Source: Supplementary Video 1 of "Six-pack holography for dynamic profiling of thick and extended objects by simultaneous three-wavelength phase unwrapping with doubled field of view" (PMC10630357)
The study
The authors build a label-free holographic microscope that records two fields of view (FOVs), each at three wavelengths (490, 532, 692 nm), in one camera exposure, and test ways of computing optical path delay (OPD) maps of thick transparent samples.

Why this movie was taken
To test the system on living tissue while the sample is scanned. The sample is a monolayer of live onion (Allium cepa) epidermis in phosphate buffer under a coverslip, unstained. Top left: raw hologram with both FOVs overlaid, inset enlarged. Top right: its Fourier transform, with the six signal regions circled. Bottom: OPD maps before (left) and after (right) hierarchical unwrapping, with FOV 1 and FOV 2 joined and their overlap boxed in green. Colour gives OPD relative to the medium, dark to yellow, -100 to 2000 nm. Acquired at 8 frames per second; no clock is printed. Scale bar 50 µm.

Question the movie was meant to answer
Can OPD maps across two joined FOVs be obtained while the tissue is scanned, and how do the maps before and after hierarchical unwrapping compare?

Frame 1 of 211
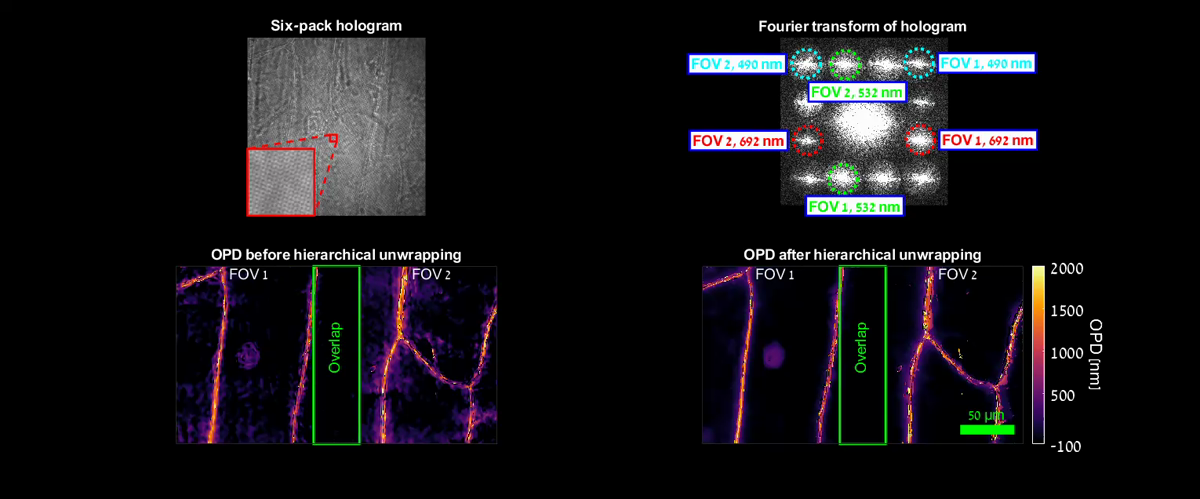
The onion epidermis is a single layer of elongated, tightly joined cells. Each is enclosed by a cellulose-pectin wall and is normally filled mostly by one watery vacuole, with the cytoplasm and nucleus pressed into a thin layer and strands around it. In living cells, turgor presses the protoplast against the wall, and actin-myosin streaming moves organelles through the cytoplasm. No stain is used: contrast comes from optical path delay, which grows with thickness and with refractive index above the medium.

Here the side walls between neighbours give the largest delays, often above 1000 nm, because light travels down through dense, upright wall material. The walls meet at three-way junctions, where cell ends fit between neighbours. Most of each cell interior lies near zero, as expected for dilute sap close to the buffer in index, though the reference level may also contribute. One cell about 80 µm wide holds a rounded body roughly 20 µm across with a delay near 300 nm, almost certainly its protein- and DNA-rich nucleus. In the next file, a ring-like body about 6 µm across lies close to the side wall; it may be a plastid or vesicle. No protoplast has visibly pulled away from its wall, so there is no sign of plasmolysis, but one frame cannot show streaming.

Scanning will test whether these structures stay measurable across both fields. Unwrapping already removes patchy noise from the interiors and makes the nucleus more uniform.

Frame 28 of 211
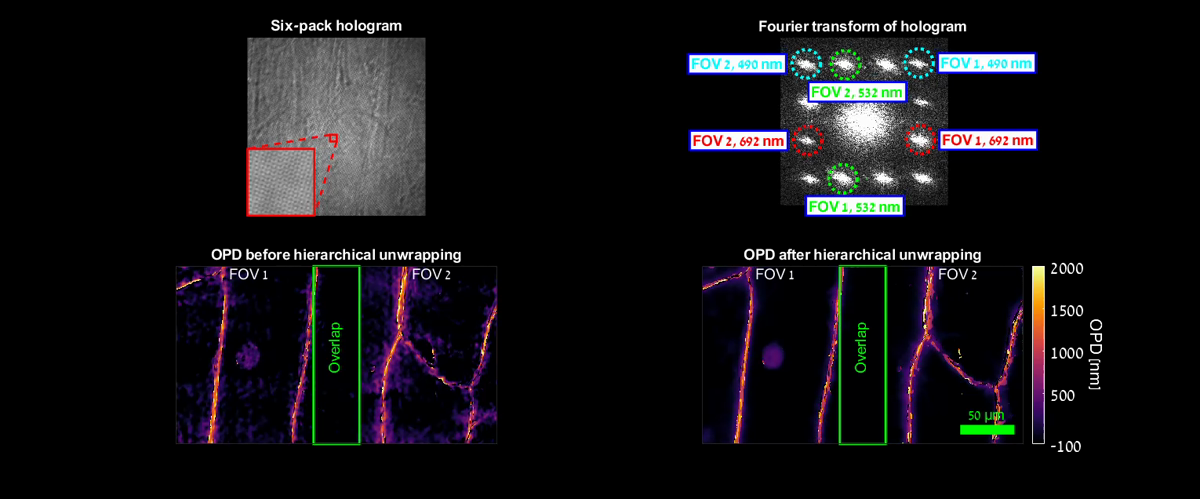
The epidermis holds its shape over these roughly 3.4 s, and no protoplast pulls away from its wall. For the first 2.75 s the wall junctions and the nucleus stay within about 0.3 µm. The stillness fits a turgid tissue whose stiff, glued walls fix each cell to its neighbours, with the nucleus probably held by actin strands and thin cytoplasm. The small ring-like body beside the next file's side wall also stays in place, within about 1 µm. In other onion epidermal cells, the fastest particles stream at about 2.5 µm per second (PMC2504477), so this body is not being carried that way. It is only one body, though, and smaller organelles cannot be followed, so streaming elsewhere is not excluded.

In the last half second, walls and nucleus shift together by about 1 µm along the cells' length. The end walls look thinner and broken at the end, with lower delays, while the long side walls remain strong. The walls have probably not changed: the diffuse halos around the Fourier signals shrink as this jolt begins, as expected if stage motion along the cells' length blurs structures lying across it.

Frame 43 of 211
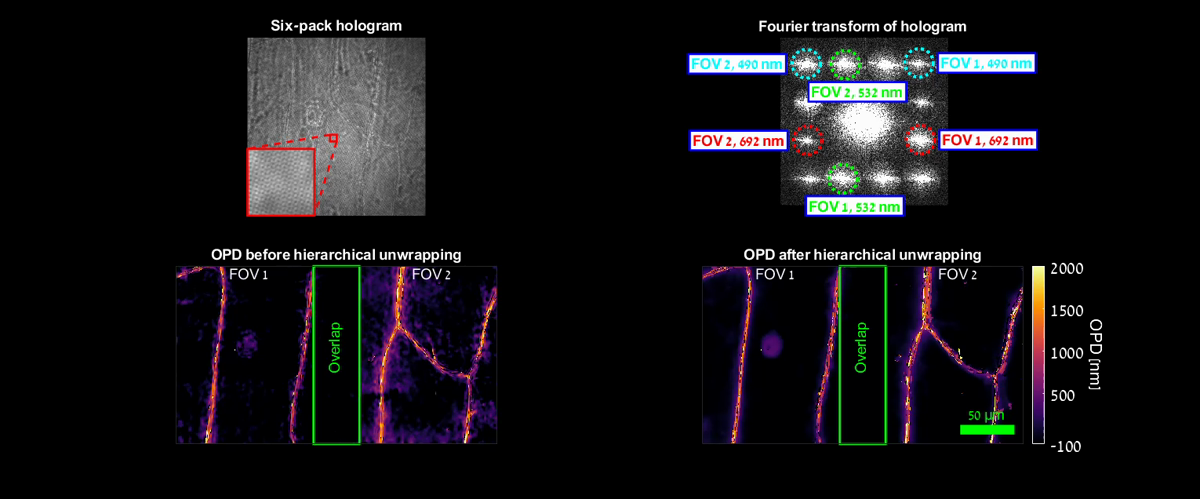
The epidermis is carried along as one rigid sheet, with no sign that its cells are moving or deforming by themselves. For about another second, the walls and nucleus creep together, reaching about 2 µm from their starting place. The sheet then reverses, and walls, three-way junctions and nucleus all shift about 11 µm along the cells' length within the last second, starting with a sudden jump. Streaming could not carry walls, so both movements must come from the stage. The nucleus keeps its distance to the junctions within about 1 µm, as expected if it is held in the cytoplasm, probably by actin strands, and carried with its wall. Slower active movement could still be hidden.

The end walls break up again for single moments during this motion, but are continuous with high delays at the end, supporting the view that their earlier thinning was optical and came with a small stage jolt. The nucleus is noisy and patchy before unwrapping but still a compact body near 300 nm after it, so its delay remains readable during motion.

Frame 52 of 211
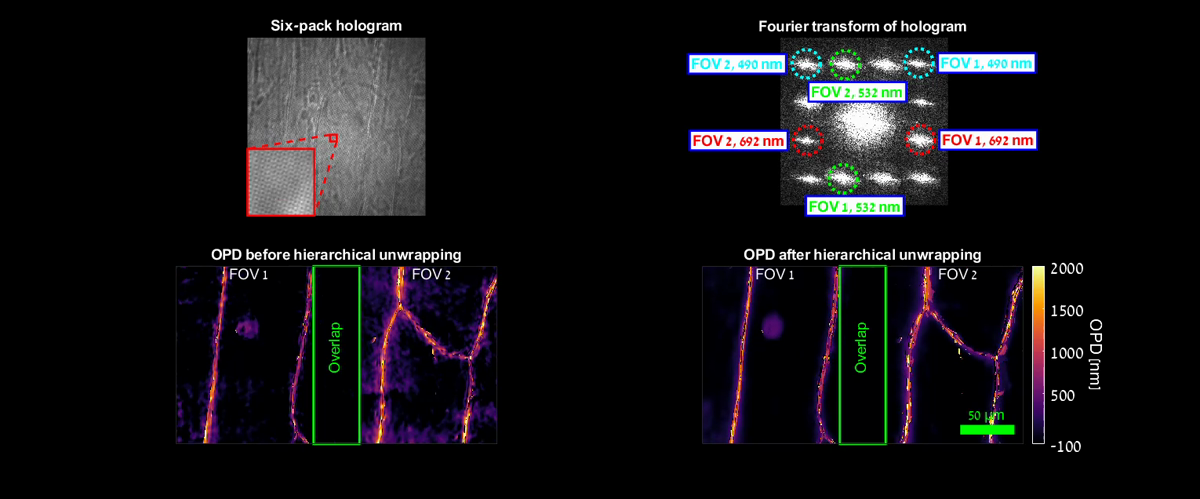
The epidermis is still moving only as a rigid, wall-bound sheet, with no visible movement or growth of its own. The nucleus and two three-way junctions travel together along the cells' length by about 17 µm in 1.1 s, at a fairly steady pace, so the scan carries them all. The distance from nucleus to junction again holds within about 1 µm. Over this second, therefore, the nucleus shows no displacement as large as free transport at several µm per second would give. It is probably moored in the cytoplasm, though slow nuclear migration remains possible.

The left neighbour's end wall passes out of view, while the oblique end wall farther right keeps its shape as it moves. After unwrapping, the nucleus remains rounded at a few hundred nanometres, so its optical mass shows no clear change. A bright speck by that oblique wall stays put while the tissue slides past, so it is probably a residual phase error rather than an organelle. Streaming remains unresolved.

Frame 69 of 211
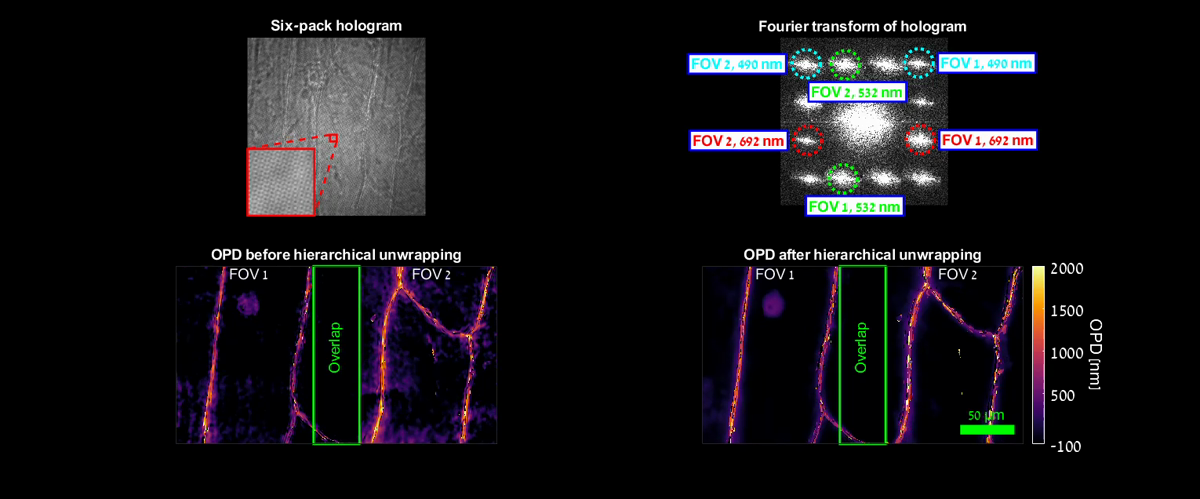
The epidermis keeps its cell pattern as the scan carries it along, bringing a new three-way junction fully into view. There, the neighbouring cell's oblique end wall meets the nucleus-bearing cell's side wall and runs into the overlap between the two fields. The side wall bends where they meet, as expected where turgor loads walls glued together by the pectin-rich middle lamella, though the angle was probably set during growth.

The nucleus and the older junctions move together by about 20 µm in 2.1 s, slower on average than in the previous second and slightly uneven. Walls share the change, so it belongs to the scan. The nucleus holds its distance to those junctions within about 1 µm, and the small ring-like body in the neighbouring cell keeps its place beside its wall within about 2 µm. Neither is being carried by fast streaming, which again supports a moored nucleus; finer organelles are unresolved. No protoplast pulls away from its wall, so plasmolysis remains absent. The speck below the other oblique wall again stays put, strengthening its reading as a phase error.

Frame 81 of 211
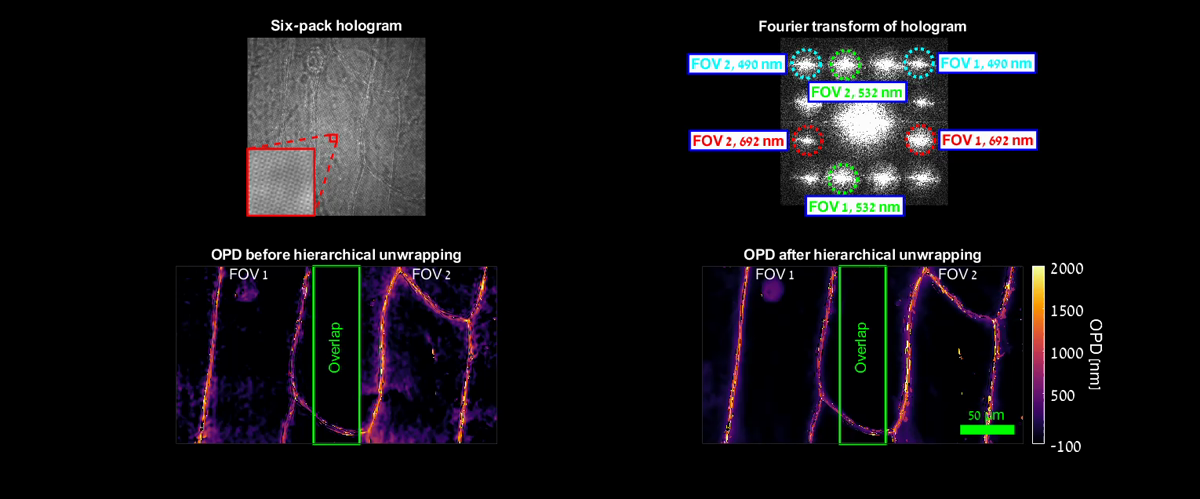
The scan now brings the whole oblique end wall of the middle cell into view, showing how this cell closes off against the next one in its file. The wall curves from the nucleus-bearing cell's side wall, through the overlap, to a second three-way junction on the opposite side wall. It stays continuous across both fields. The end wall in the neighbouring file meets that same side wall well over 100 µm away, so the files are staggered like bricks. In other plant tissues, dividing cells tend to avoid placing new walls opposite existing junctions, which limits four-way corners; that probably set this pattern long before the movie. Both end walls bow the same way, perhaps reflecting growth or unequal pressure.

Nucleus and junctions advance together by about 14 µm in 1.5 s, near the earlier average speed, with no relative displacement clearly above measurement error. The nucleus remains compact and no plasmolysis appears. The small body beside the middle cell's side wall also travels with that wall, but finer organelles still cannot be resolved.

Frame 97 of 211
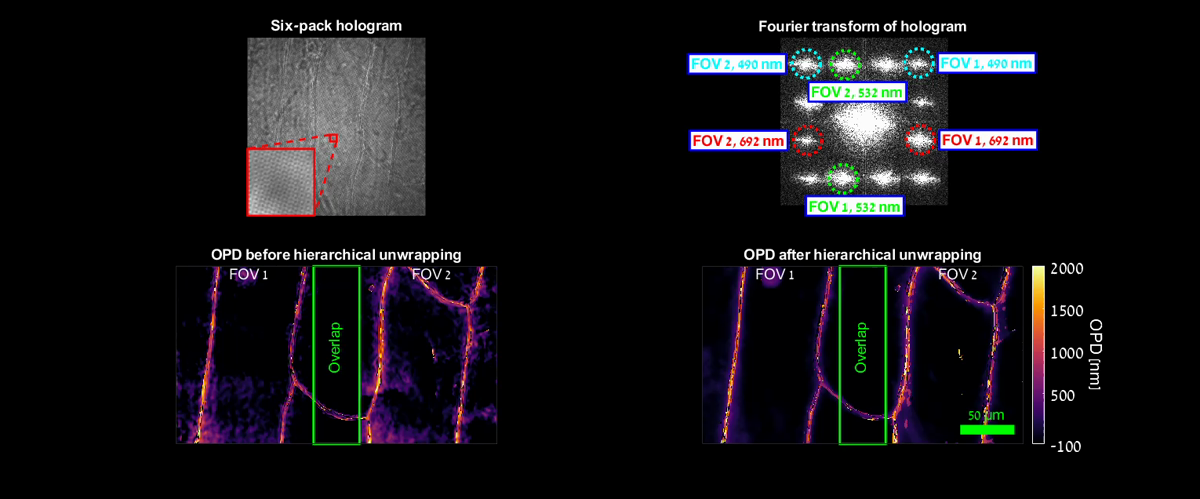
The epidermis still rides the scan as one turgid sheet, with no visible movement of its own. The junctions at both end walls advance together by about 14 µm in 2 s, slower than before, and the middle cell's curved end wall keeps its bow and both attachments. The nucleus's leading edge is now leaving the field, so this interval is a weaker test of mooring. The small body in the middle cell stays fully in view and holds its place beside the side wall within about 2 µm, so it is not carried by fast streaming.

The hazy patches beside the side walls could be mistaken for cytoplasm. They stay largely fixed in the field while the walls pass, and mostly vanish after unwrapping, so they are probably phase noise. One faint patch is different: just beyond the curved wall's second junction, on the neighbouring cell's side, it persists after unwrapping. Too little is in view to say what it is.

The end walls give lower delays than the strongest side walls. They may be thinner, or tilted so that light crosses less wall material. No plasmolysis appears.

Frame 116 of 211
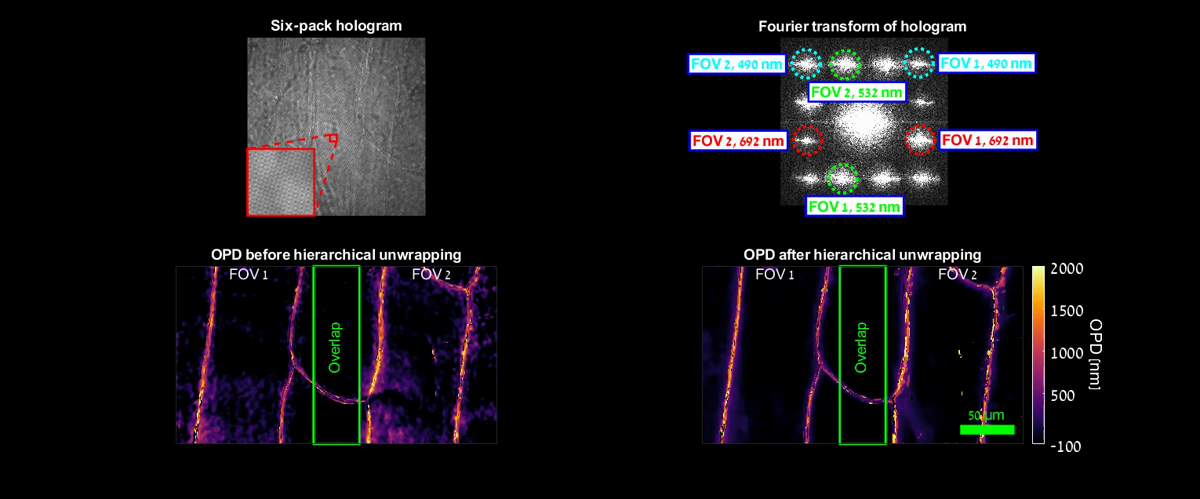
The epidermis still moves only as a wall-bound sheet, and the next cell of the middle file is coming into view beyond the curved end wall. Its side walls continue those of the first cell at a similar spacing, about 80 µm. This fits a file built by divisions across the long axis and then stretched together, although that history lies outside the movie.

The junctions of both end walls advance together by about 15 to 16 µm in 2.4 s, but most of this comes in the first 1.6 s, and they slow to roughly 3 µm/s in the last 0.75 s. All the walls share the slowdown, so it belongs to the scan.

In the neighbouring cell, a faint wedge now fans out from the side wall just where the curved end wall attaches. It reaches about 170 nm, stays after unwrapping and travels with the junction within about 1 µm, so it belongs to the tissue. It could be cytoplasm gathered in a strand, or a fold or tilted part of the wall.

The nucleus has now left the field, ending the test of its mooring, and the small body is just leaving, having kept its place beside the wall. The curved wall keeps its bow and attachments, and no protoplast visibly retracts.

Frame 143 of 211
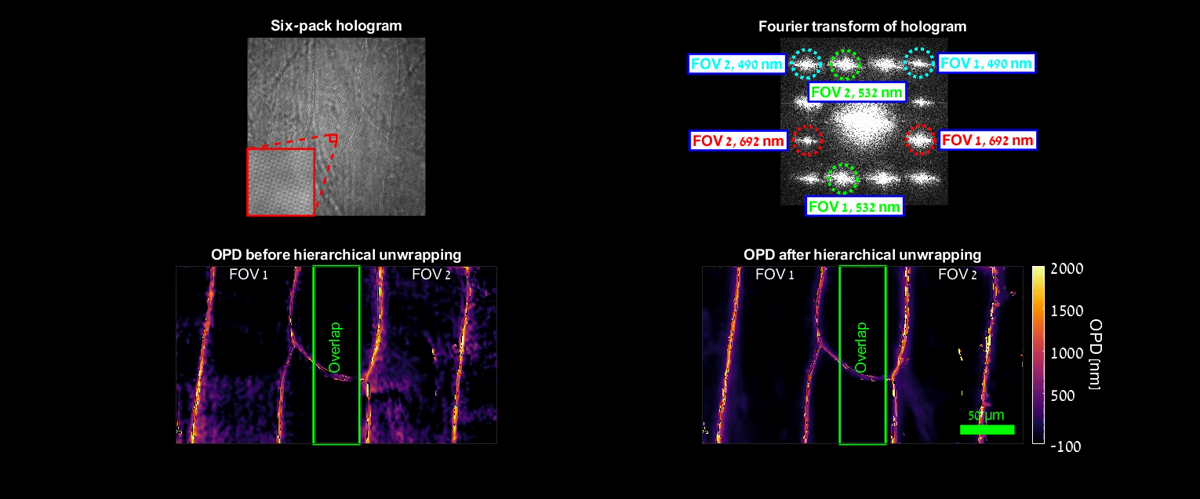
The epidermis again rides the scan as one stiff sheet. Both junctions of the curved end wall advance together by about 20 µm in 3.4 s along the cells' length, unevenly: slowly at first, fastest midway, then at a steadier 5 to 6 µm/s. The end wall keeps its bow and attachments throughout. A bow that holds through these changes of speed looks like a set feature of the wall, perhaps maintained by a steady pressure difference, rather than a response to stage motion.

The faint wedge in the neighbouring cell also travels with the junction within about 1 µm, and more of it is exposed: it narrows away from the side wall toward a thin tail about 60 µm out. Its unchanged shape fits a stable cytoplasmic strand or a fold in the wall. No body can be followed along it, so it shows no streaming.

The neighbouring file's end wall leaves the field, while about 60 µm of the middle file's next cell is now exposed beyond the second junction. No nucleus appears in this stretch, so it probably lies farther along, although one giving little delay could be missed. That interior stays near zero, consistent with a large vacuole of dilute sap. No protoplast visibly retracts.

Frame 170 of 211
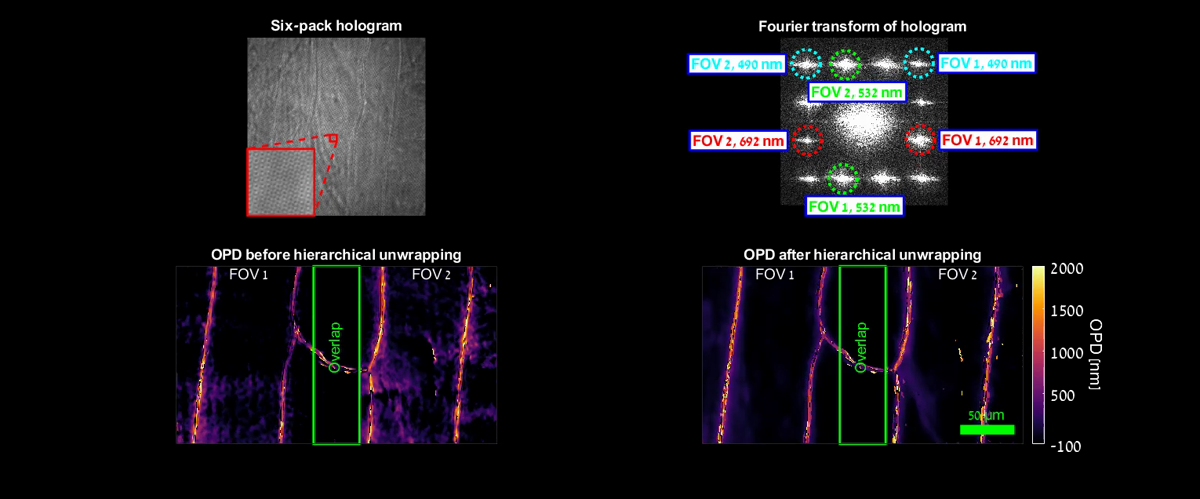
The epidermis takes one short step with the scan and then rests, its walls keeping their pattern. The two junctions of the curved end wall advance together by about 10 µm in the first 1.25 s, with a sideways shift of about 2 to 3 µm near the end of the step. They then stay within about 0.5 µm for some 1.5 s. Their bow and attachments persist at rest, as expected for a set, turgor-loaded wall.

This pause was a good chance to see streaming. The wedge in the neighbouring cell keeps its shape and its place beside the junction, and no body moves along it or through the interiors. Small organelles and thin cytoplasm may simply add too little delay beside the vacuole, so streaming is not seen but not excluded. About 10 µm more of the next cell is exposed, still without a nucleus.

In the last half second the sheet slips back by 2 to 4 µm and starts forward again. In the last frame the end wall gains broken, high-delay patches while the diffuse Fourier halos shrink. Wall material would hardly change that fast, so motion and the resulting phase errors are likelier. No protoplast visibly retracts.

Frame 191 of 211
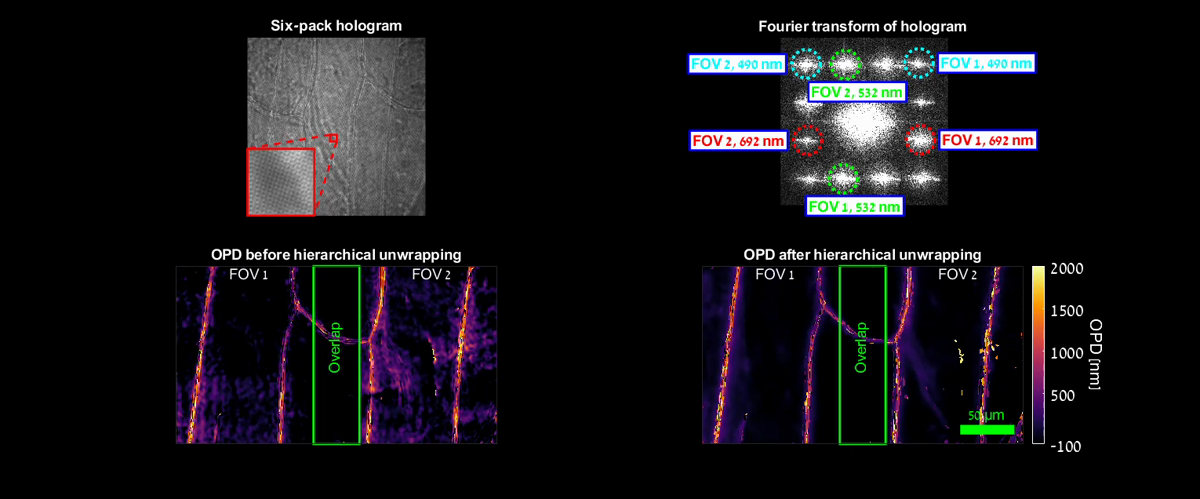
The epidermis moves on as one wall-bound sheet, with no visible deformation of its own. Both junctions of the curved end wall travel together by about 26 µm along the cells' length in 2.6 s, at a fairly even pace of roughly 10 µm/s, and the wall keeps its bow and both attachments. The broken, high-delay patches on that wall are gone within about 0.4 s, leaving a thin, low-delay line. This supports the view that its cellulose-pectin material had not changed and that the patches were phase errors as motion resumed.

The wedge in the neighbouring cell rides along with the junction within about 1 to 2 µm. It now shows its whole form: a broad base at the side wall tapering to a thin tail some 70 µm along the cell. A cytoplasmic strand spreading into the layer beside the wall would look like this, but so might a crease in the wall.

About 25 µm more of the next cell comes into view, still without a nucleus, so its nucleus probably lies farther along, unless its delay is too small to show. Bright specks in and beside the far side wall multiply after unwrapping, but the cluster stays put while the walls slide past, so they are probably residual errors rather than organelles. No protoplast visibly retracts, and streaming remains unresolved.

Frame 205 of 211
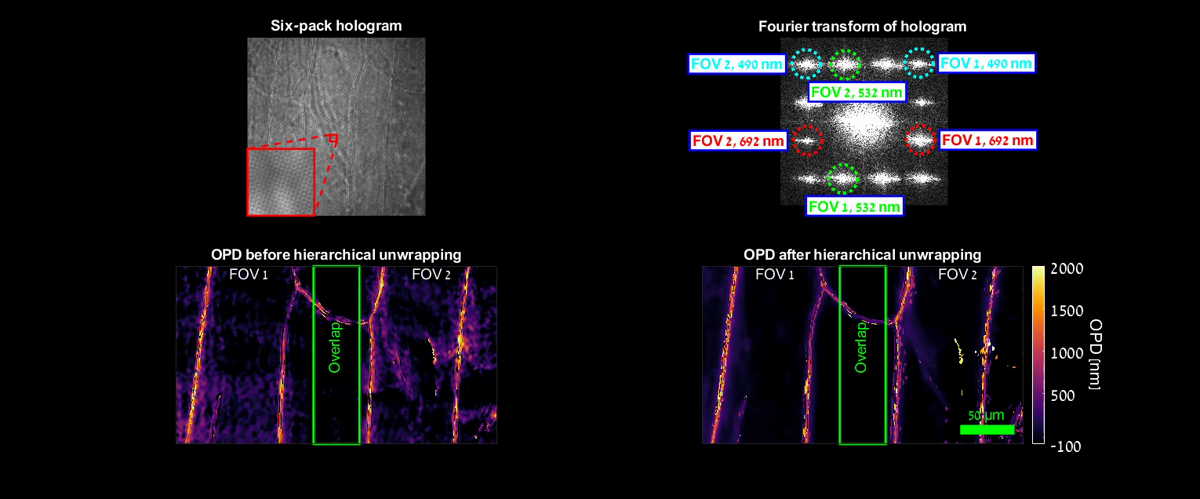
The epidermis keeps moving as one wall-bound sheet, and its cells show no deformation of their own. Both junctions of the curved end wall advance together by about 16 to 18 µm in 1.75 s, near the previous pace of about 10 µm/s, while the bow and both attachments persist. Small breaks near one junction come and go between moments, so they are probably phase errors rather than gaps in the wall.

Before unwrapping, the end wall often splits into thin parallel lines a few µm apart. This separation looks too wide for two primary walls and their middle lamella alone. The lines could be the upper and lower edges of a tilted wall, which would fit its lower delay, but diffraction could produce them too.

The next cell is now exposed for over 100 µm, still without a nucleus. The faint wedge slanting from its neighbour's side wall is carried with the tissue, holding its place relative to the junction within about 1 µm, so it is a real structure and not a phase error. Its delay falls from about 160 nm near the base to about half that or less toward the tail, as expected if it thins. A cytoplasmic strand and a wall fold both remain possible. Small specks along it stay fixed in the field instead, so they show no streaming. No protoplast visibly retracts.

